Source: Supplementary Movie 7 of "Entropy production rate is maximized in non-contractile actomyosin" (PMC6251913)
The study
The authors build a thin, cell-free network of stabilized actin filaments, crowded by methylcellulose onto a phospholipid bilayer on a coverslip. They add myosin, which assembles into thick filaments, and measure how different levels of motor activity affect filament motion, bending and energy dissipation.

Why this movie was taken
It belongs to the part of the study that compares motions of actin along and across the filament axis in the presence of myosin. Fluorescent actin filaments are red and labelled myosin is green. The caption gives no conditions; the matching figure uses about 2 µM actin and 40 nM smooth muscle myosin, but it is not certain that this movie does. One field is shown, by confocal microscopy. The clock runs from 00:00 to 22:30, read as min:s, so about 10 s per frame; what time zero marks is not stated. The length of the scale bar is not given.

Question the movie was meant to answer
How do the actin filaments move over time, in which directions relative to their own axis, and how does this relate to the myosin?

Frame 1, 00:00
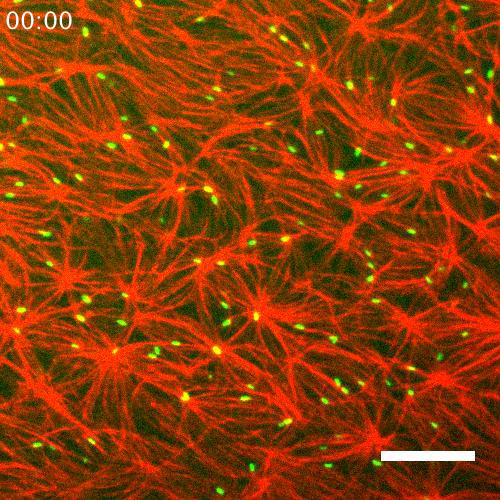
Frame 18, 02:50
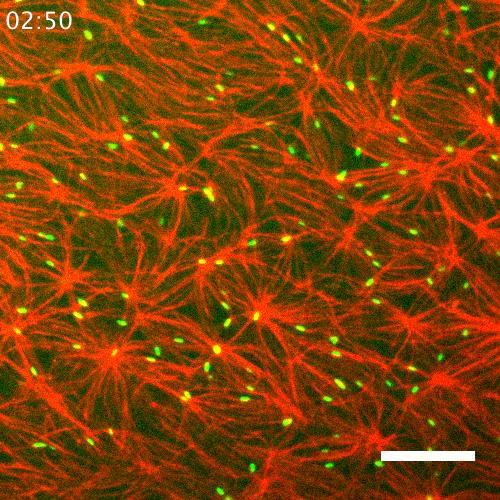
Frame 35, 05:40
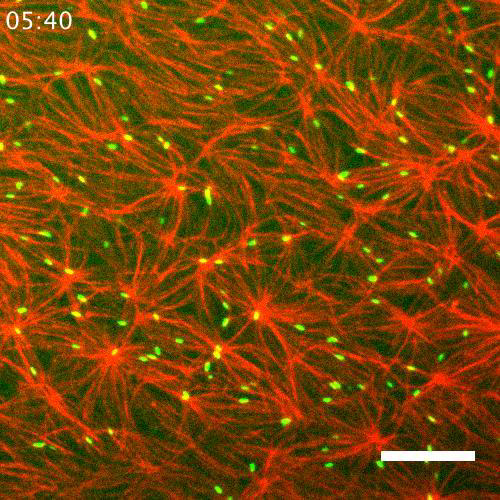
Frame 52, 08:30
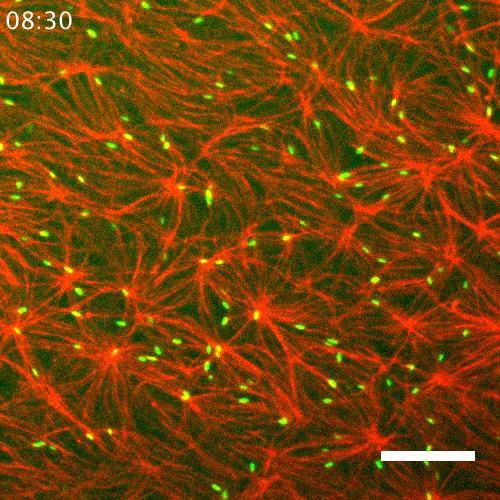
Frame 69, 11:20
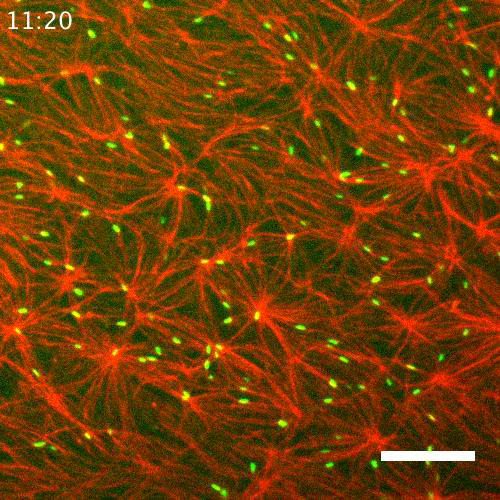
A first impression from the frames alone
Thick filaments slow markedly while actin fluctuation stays about the same. The fastest thick filaments fall from more than a third to about a seventh of their own length per minute, while the actin pattern keeps changing by about as much per interval. If motor stepping drove most transverse actin motion, both should decline together. The dissociation suggests that much visible actin motion is thermal, or that slowed, multiply attached motors still pull on actin without travelling. The second idea would hide motor work from myosin tracking.

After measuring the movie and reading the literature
Motors slow; actin jitter stays about the same
In one recording of a test-tube actin network, myosin filaments lost about half of their speed or more over 22 minutes while the sideways jitter of the actin changed little, so the jitter does not simply follow how fast the motors travel; whether it is heat-driven was not tested.

The finding has two halves: thick filaments slow, and actin keeps fluctuating. Both hold in this one field. What drives the remaining fluctuation was not tested: that needs a recording without motors, with inhibitor or with fresh ATP, and no opened movie offers one.

Motors. In a fixed cohort of 105 thick filaments, after drift removal, mean squared displacement fell to 0.19-0.35 of its starting value at 10 s and 0.12-0.29 at three minutes. The 95th-percentile speed fell from 0.36 to 0.15 body lengths per minute, the first reader's numbers almost exactly; filaments above 1 px/min went from 15% of 97 to 3% of 105. Medians fell too. There is a partial rebound at long lag in the fourth epoch.

Actin. The red channel bleaches, so raw frame differences fall by a third and mean little. Corrected for noise and contrast, pattern change away from myosin was flat (0.051 to 0.056), as was transverse displacement of arms. Motion shared by 4,630 pairs of points along the same arm changed by a factor 0.89 (0.66-1.17) at 10 s and 0.87 (0.47-1.52) at three minutes. A less controlled version fell by 24-38%. So actin may have declined somewhat, but less than the motors. Known synthetic motion was recovered alike at early and late contrast.

Meaning. Most visible jitter does not scale with motor travel. Arms far from motors fluctuate nearly as much as near ones, and the paper's own myosin-free network shows the strongest short-range perpendicular excess (Fig. 5b); a mainly thermal or passive origin is therefore my best inference (0.55). Evidence also points the other way: local actin motion correlates weakly with local motor motion in all five epochs at 10 s (rho 0.22 pooled, n=168), near arms exceed far ones at 60 s, and Fig. 3 shows larger long-wavelength fluctuations with myosin. Motors therefore contribute, and slowed motors that pull without travelling remain possible. Why they slow is unknown.

Source and literature. The paper calls the transverse motions myosin-derived plucking and assumes a steady state; in the parts I read (not Figs 1, 2, 4) it does not report the slowing or the dissociation. The pluck in Fig. 5a is real in the pixels but appears at about frames 39-40, not at the printed 1270-1280 s (visual match). Nearest related work limits motor travel by architecture (PMC9669029) or uncouples ATP use from contraction (PMC11043346). What is new is small: a time-resolved dissociation in one movie.

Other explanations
1. Slowed, multiply attached motors keep tugging without travelling (about 0.2). For: actin motion is larger near myosin, early and late, and the local correlation at 60 s is strongest late. Against: far arms move nearly as much. Not excluded, since tension spreads through the mesh.
2. Both decline together, actin only partly, over a thermal background (about 0.2). For: -11 to -38% at 10 s depending on the estimator; weak positive local coupling in 5 of 5 epochs. Against: pattern decorrelation is flat and the confidence intervals for actin include no change.
3. Imaging noise or bleaching sets the floor (about 0.05). Against: noise-corrected measures, lag dependence, covariance along arms, and zero-motion synthetic data giving zero. Noise does inflate the raw frame difference.
CAUSE OF THE SLOWING (separate, untested): ATP run-down, photodamage, inactive heads or trapping at foci.

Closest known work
Nearest opened: PMC6251913 (source, passages and Figs 3, 5): same movie, calls the transverse motion myosin-derived, includes thermal controls. Left as new: in this one movie motor travel falls several-fold while transverse actin motion changes little. PMC9669029 (opened, passages): tracks thick filaments and network strain in related networks; branched actin cages thick filaments; compares architectures, not motor travel against actin jitter over time. PMC11043346 (opened, passages): high ATP consumption without contraction in branched networks; measures ATP, not jitter. PMC2737638 (search abstract only): thermal, not myosin, forces drive submicron particles in living cytoskeleton; same principle, other system. PMC7585442 (search abstract only): a tracking-free method for non-equilibrium Brownian movies.

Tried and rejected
Raw frame differences (noise and bleaching). Near/far pixel decorrelation (near-myosin pixels include green bleed-through; they gave 0.087 to 0.123 against 0.050 to 0.060 far, a check, not used). Lag-0 ridge floor of about 0.19 px2 as a thermal measure (above the synthetic floor of 0.02-0.03, but camera and codec noise are spatially correlated, so not separable from fast motion). Scripts in checks failed and were rerun. Testing in other movies was not possible.

